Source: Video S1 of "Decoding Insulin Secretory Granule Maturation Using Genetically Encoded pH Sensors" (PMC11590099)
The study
The authors build genetically encoded FRET pH sensors, send them into the lumen of insulin secretory granules by fusion to neuropeptide Y (NPY), and read them by fluorescence lifetime imaging (FLIM) with phasor analysis, to measure the pH of single granules in living INS-1E cells, a rat insulinoma beta-cell line.

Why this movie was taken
It is a single-frame time-lapse accompanying the description of granules in whole cells. Cells transiently express NPY-pHLeon (mTurquoise2 donor, mNeonGreen acceptor); puncta are individual granules or clusters of them. The rainbow pseudocolour appears to be the paper's scale for sensor protonation, derived from donor lifetime: more protonated means lower pH. No colour key is printed, and the text does not say which colours are the acidic end. No stimulus is mentioned for this movie. Single panel, two-photon excitation; frame interval and total duration are not stated. Scale bar 5 µm.

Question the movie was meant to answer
How do the labelled granules behave over time in a living cell, and does their behaviour differ with their pH or position?

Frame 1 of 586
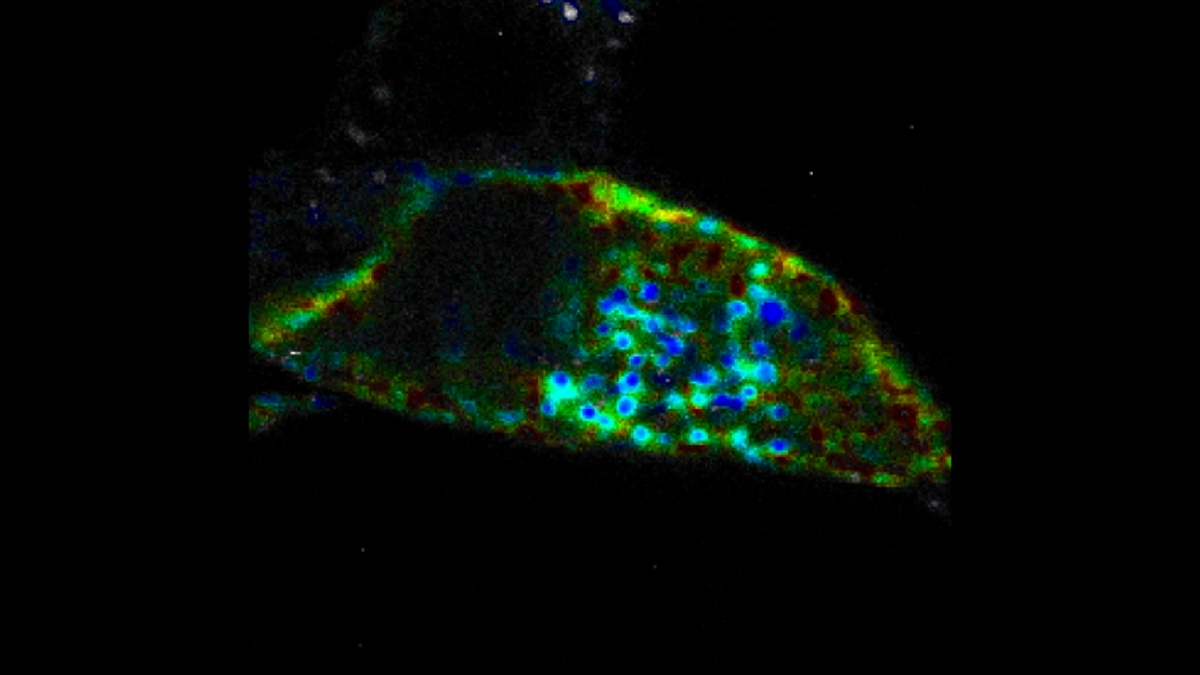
This is an INS-1E beta cell, whose job is to package insulin into dense-core granules and release it by exocytosis. In beta cells generally, proinsulin passes from the near-neutral ER through the Golgi into budding granules, where V-ATPases pump in protons; the falling pH supports the convertases that cut proinsulin to insulin. NPY carries pHLeon along this route. Acid protonates the mNeonGreen acceptor, weakening FRET and lengthening the mTurquoise2 donor lifetime, so lifetime reports luminal pH. The movie probes whether a granule's movement relates to its pH or location.

At the start, the cell holds a dense granule pool beside the nucleus, the large sensor-poor area. Granules thin out toward the far tip, and a few sit near the plasma membrane. Most puncta share one end of the lifetime scale, while the diffuse signal among them and along the cell edge lies toward the other. Since granules are acidic and the ER is not, the puncta are probably the acidic end and the diffuse signal probably sensor in the ER. Granules also differ among themselves, perhaps in maturity, although their distinct rims may only be blur mixing granule and surrounding signal. The largest punctum could be a cluster or a degradative compartment. Motion cannot yet be judged.

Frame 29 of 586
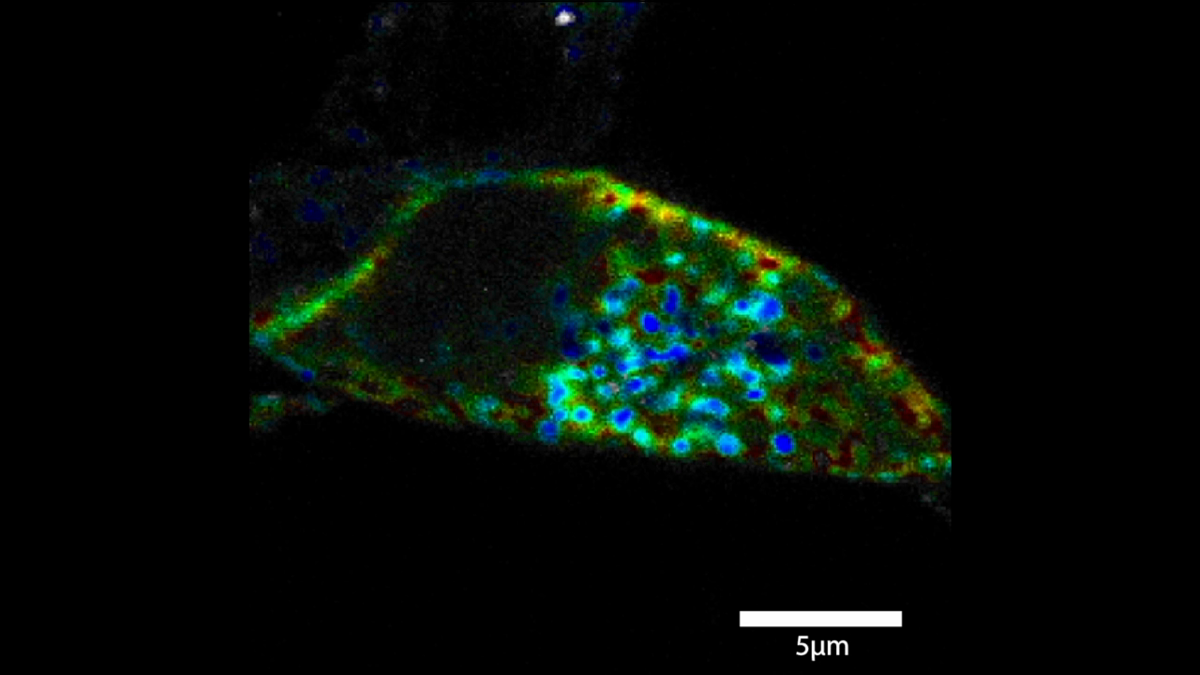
The granule pool is turning over its internal arrangement while staying where it is, beside the nucleus. Within the crowded centre, granules change neighbours so much that most cannot be matched from start to end, yet the pool's borders and the cell outline hold. In beta cells generally, granules jiggle within the actin and microtubule network, with occasional motor-driven runs; that mix would fit here, but I cannot follow single paths or separate the two.

Some structures barely move. The largest punctum stays at the pool's outer side, as a bulky cluster or degradative body might, and a strongly protonated granule stays close to the lower membrane, possibly tethered. Beside the nucleus, a bright patch of intermediate lifetime persists; it could be Golgi, or granules overlapping ER.

The large punctum's lifetime drifts toward the less acidic end, then partly returns, which may reflect focus or overlap more than pH. No fusion is evident, and strongly protonated granules include both mobile and static ones, so pH does not yet predict movement.

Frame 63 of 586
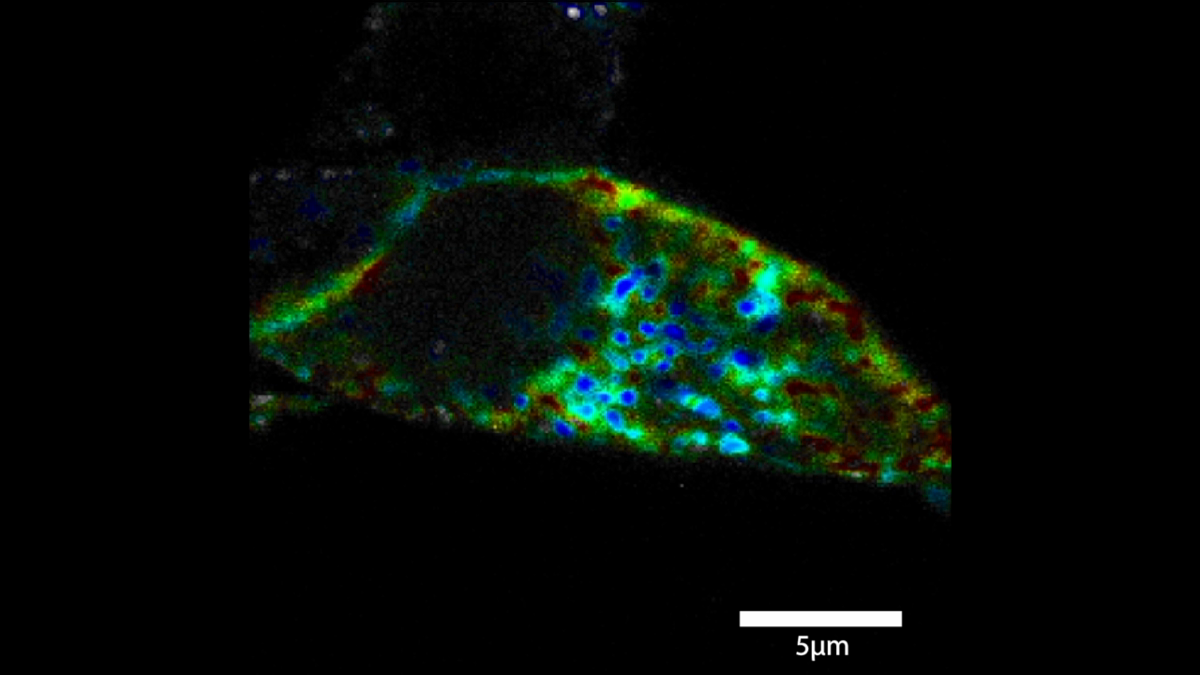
The granule pool keeps reshuffling, and its upper edge is now changing too. Strongly protonated granules appear in the formerly sparse strip between the nucleus and the upper membrane, first as separate puncta along the nuclear border, then as a small group slightly deeper. In beta cells generally, kinesin and dynein carry granules along microtubules, so directed transport along the nuclear edge is possible, though drift into the focal plane would look similar. Some puncta briefly become streaks or arcs, probably granules moving while the image was built up.

The protonated granule near the lower membrane, which I called possibly tethered, holds its place at first but is then lost from its site. It may have moved sideways or out of focus; exocytosis cannot be shown. The large outer body stays put and now looks multi-lobed, favouring a cluster. The intermediate-lifetime patch at the lower nuclear edge also persists while granules shift around it, fitting Golgi. Acidic granules thus include both long-stationary and mobile ones.

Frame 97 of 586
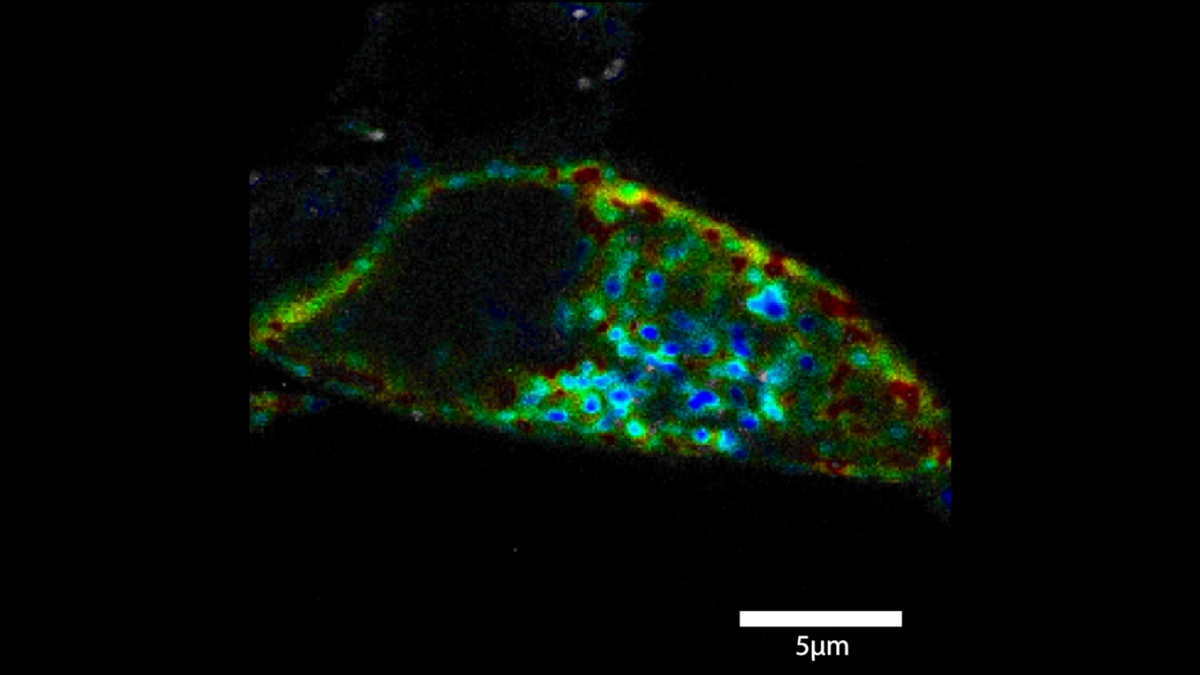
The cell keeps remixing its granule pool without moving the pool itself, and individual structures now show how varied that mobility is. The acidic group that had appeared beside the upper nuclear border loosens into separate puncta, so it was a passing gathering rather than a new store. A strongly protonated granule appears in the sparse cytoplasm outside the main pool, tipward of the large body. It moves roughly 0.8 µm in one direction, away from the upper membrane, and is then lost before two dim acidic puncta appear nearer the pool. Slow transport along a microtubule or plain diffusion would both fit; either way, an acidic granule can travel in the outer cytoplasm without being held there.

The large body splits into lobes, becomes compact and more uniformly protonated, then looks mixed again. Rearrangement of clustered members explains this better than a lasting pH change. The patch at the lower nuclear edge repeatedly resolves into rounded puncta, so at least part of it is probably packed granules, weakening my Golgi reading. No fusion or sustained pH change is evident.

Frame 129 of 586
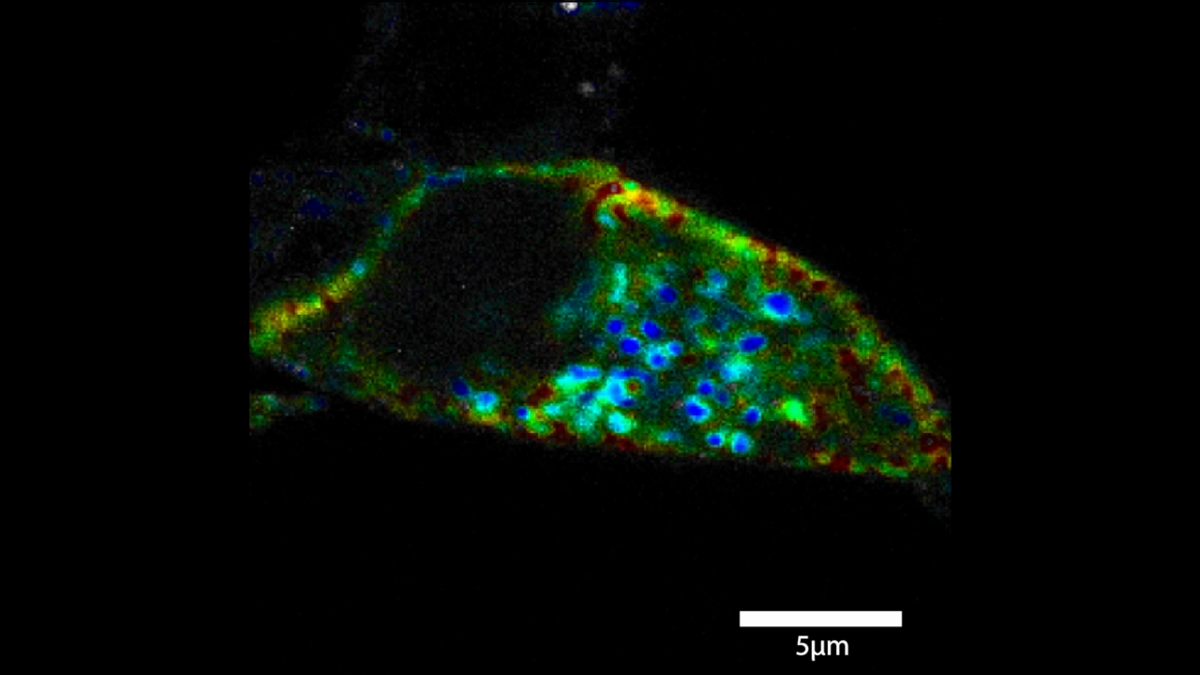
The cell keeps its granule pool in place, but a less acidic structure now stands out at the pool's tipward border. A bright body there wavers in lifetime, ends toward the less protonated end, and drifts only about half a micron while acidic granules move around it. If it is one compartment, it could be an immature granule or one losing protons. It could also be a cluster overlapping ER, and because its lifetime has wavered, I would not yet call this a pH rise. It does suggest that low mobility is not confined to acidic granules.

Acidic granules again pass through the upper perinuclear strip, gathering and then clearing. Others now appear in the narrow cytoplasm beneath the nucleus, a micron or more beyond the pool, perhaps carried along microtubules or drifting into focus. The large outer body changes from lobed to compact and more uniformly protonated, as before, without leaving its place; no fusion is evident.

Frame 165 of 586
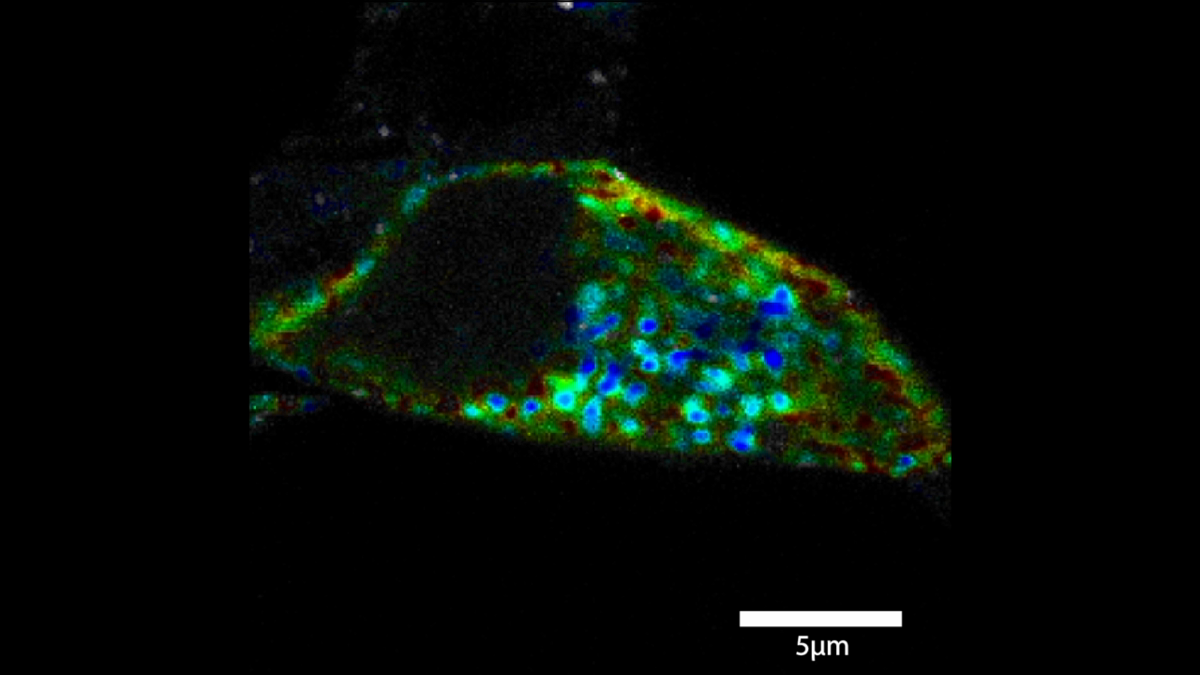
The granules keep mixing inside a stable pool, and the less acidic body at its tipward border now looks less like a distinct pH state. It barely shifts, well under a micron, but its lifetime swings back and forth, reaching its least protonated value about two-thirds through and ending intermediate, only a little nearer the acidic granules. A lasting loss of protons, or a stable immature granule, is therefore less likely than changing overlap with ER signal or focus; its low mobility is the firmer observation.

Beneath the nucleus, acidic granules now form a short file that persists while its spacing changes, so this narrow cytoplasm holds granules rather than just letting them pass. Confinement between nucleus and membrane, or a shared microtubule, might align them. The large outer body again stretches and becomes lobed in place. Finally, an acidic granule appears near the membrane at the far tip; its arrival route is unseen, and nothing shows docking or fusion.

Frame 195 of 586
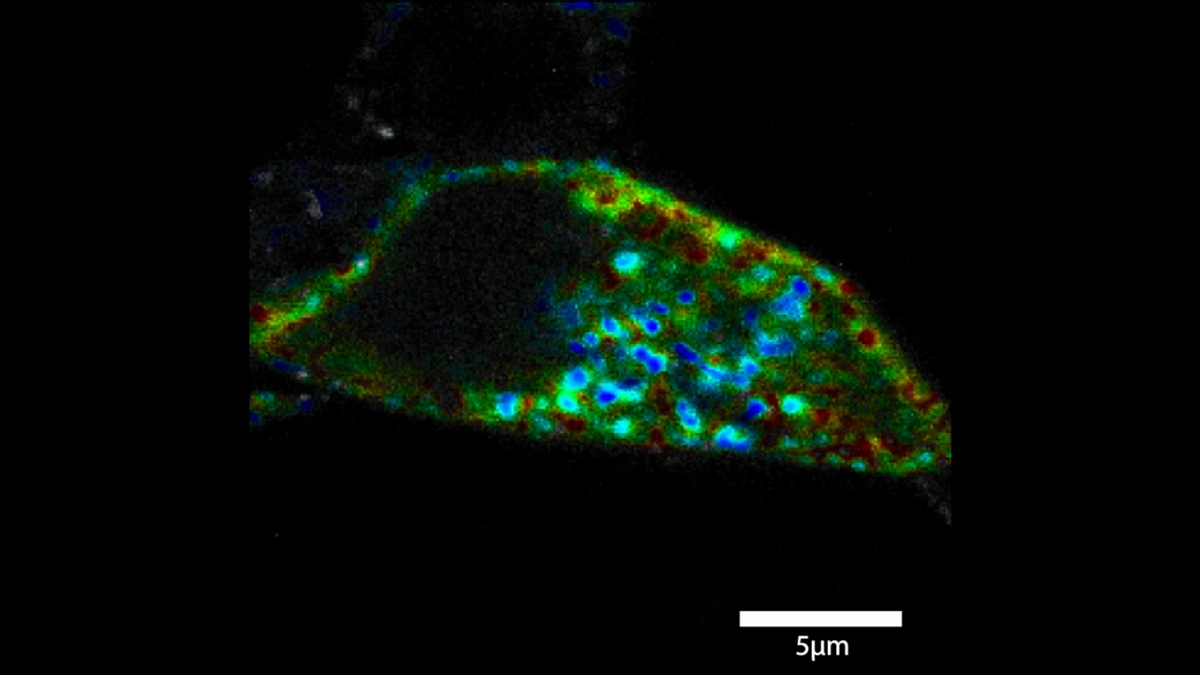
The cell keeps its central granule pool in place while granules at its margins come and go. The file beneath the nucleus contracts within a few frames to one compact, sometimes elongated body beside the pool. I overstated that site as holding granules, since most members left, merged visually or went out of focus. The acidic granule at the far tip is also soon lost, so it shows no stable docking, though its loss does not show exocytosis.

Two puncta at the plasma membrane behave differently. An intermediate-lifetime one against the upper membrane slides along it over roughly 1 µm without leaving it, as a granule on submembrane microtubules or a moving patch of ER might. A small one at the lower membrane, short of the tip, stays within about 0.2 µm while its lifetime swings between intermediate and acidic; a tethered granule fits, but it is too dim to call docked.

In the upper perinuclear strip, a strongly protonated granule is replaced at the same site by a stretched, then rounder and brighter punctum of intermediate lifetime. Overlap of that granule with a second, less protonated one explains this more simply than alkalinisation. The large outer body again splits and regroups, supporting a cluster. pH still does not clearly predict mobility.

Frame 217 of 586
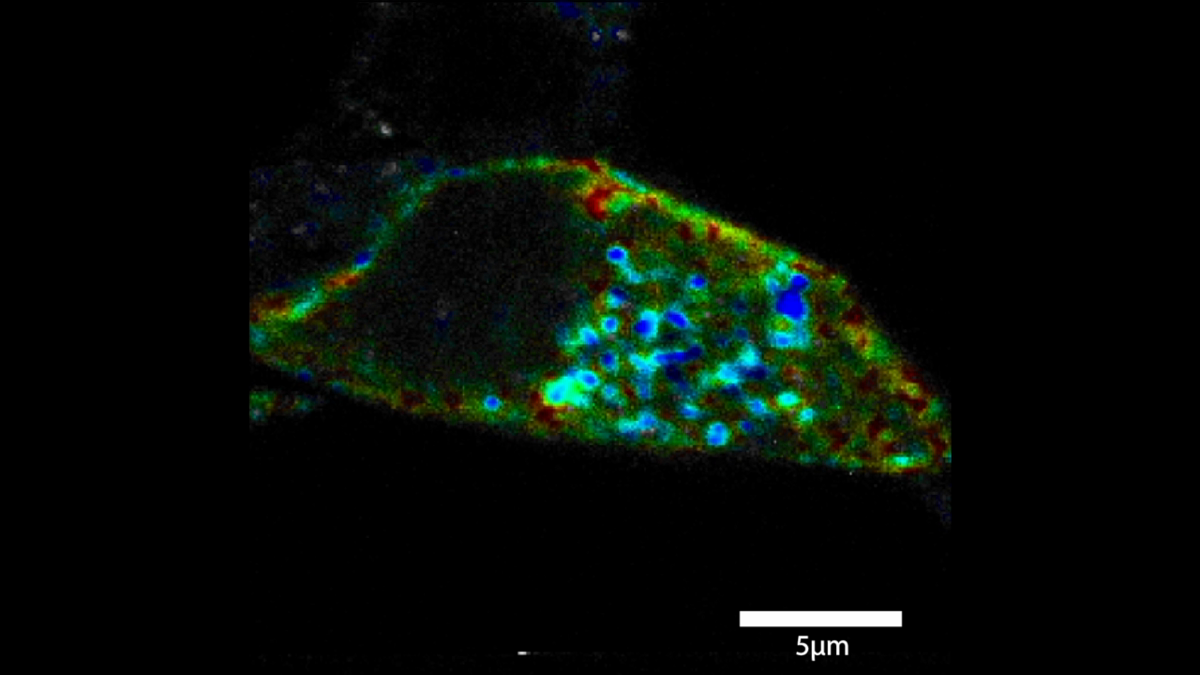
The cell keeps its granule pool mixing, while one slow-moving structure can now be followed through a lifetime change. The intermediate-lifetime punctum in the upper perinuclear strip elongates, resolves into two adjoining puncta, then leaves one with a strongly protonated core and a tail, moving only about half a micron. V-ATPase acidification could give this shift, but separation of overlapping granules, or refocusing, explains both the shape and the lifetime more simply.

The large outer body becomes compact and strongly protonated early and stays so, steadier than its earlier wavering, so an acidic core is likely, with neighbours joining and leaving its edge. The less acidic body at the tipward border also barely moves, so slow structures span the lifetime range.

The upper-membrane punctum fades into the surrounding signal, weakening the case for stable tethering; no release is shown. Nearby, low-protonation signal forms a ring about a micron wide that soon breaks up, perhaps ER remodelling around an unlabelled organelle.

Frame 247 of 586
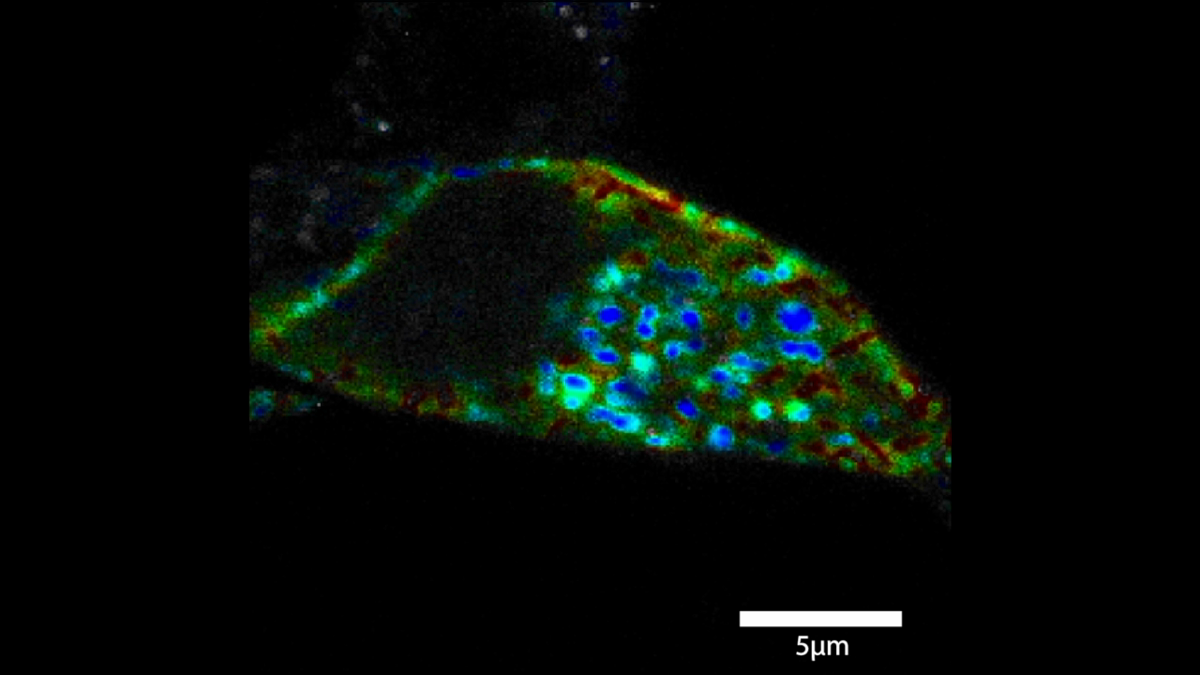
The cell keeps its granule pool mixing in place, while an acidic granule close to the lower membrane now shows sustained confinement. It stays within about a quarter of a micron as neighbours rearrange, so actin or membrane tethering may hold it, though docking and release readiness cannot be judged. The large outer body also stays compact and strongly protonated, with smaller granules exchanging around it.

The upper perinuclear punctum wavers between intermediate and strongly protonated and ends without a clear acidic core, so progressive V-ATPase acidification is now unlikely for its earlier shift. The patch at the lower nuclear edge stretches beneath the nucleus, then shrinks to a few puncta with acidic cores, again fitting packed granules at least in part.

The least-protonated signal branches beneath the upper membrane and later forms micron-long rods toward the tip. These are probably ER tubules. Mitochondria contributing short-lifetime NAD(P)H autofluorescence are an alternative, but the faint neighbouring cells show almost none of this signal, which makes the sensor itself the likelier source.

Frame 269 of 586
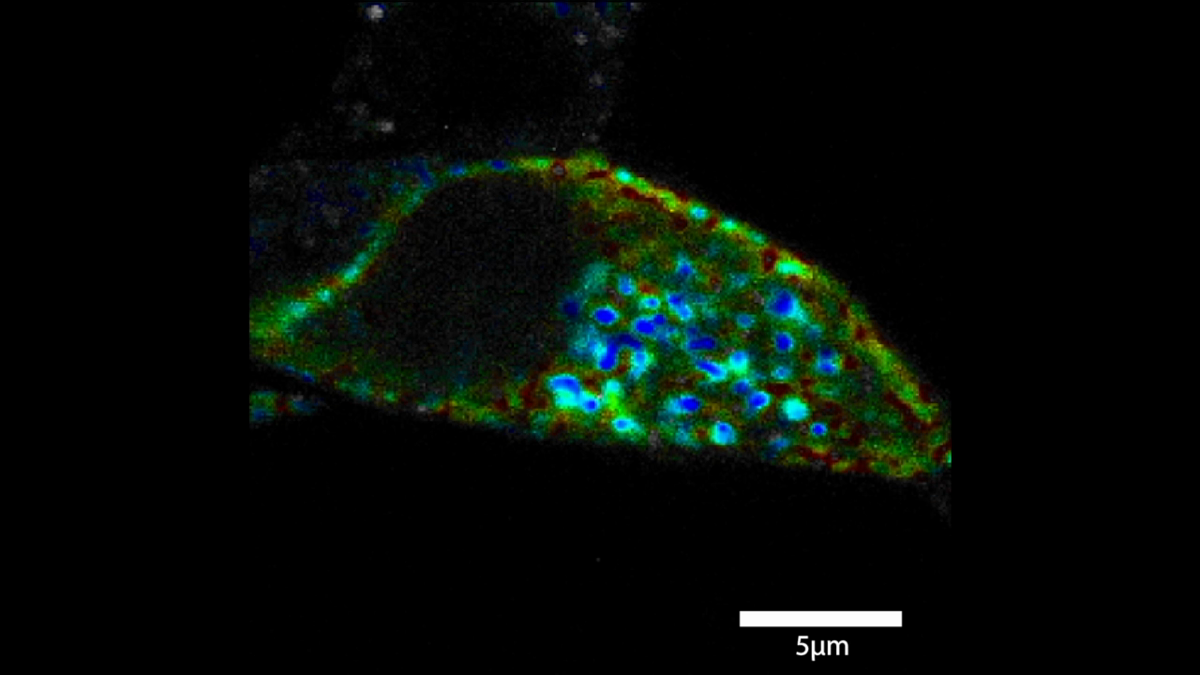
The cell keeps its granule pool mixing beside the nucleus, while the large outer body loses its compact form. It stays strongly protonated at first, then dims and loosens until its core is barely distinct, and ends smaller with an acidic core visible again. The core's return argues against lasting proton loss; cluster members dispersing or leaving focus is likelier. I therefore overstated its steadiness.

At the tipward border, the less acidic body stays in place at an intermediate lifetime while its equally slow neighbour repeatedly shows an acidic core. Their closeness makes a uniform focus change less convincing and revives a real pH difference, though overlap with ER remains possible. The granule at the lower membrane also stays confined despite a wavering lifetime, so low mobility still does not track pH.

A dim, long-lifetime body comes and goes against the nucleus. It may be a granule partly out of focus, or an autofluorescent lysosome, since the neighbouring cell shows similarly faint puncta. No fusion is evident.

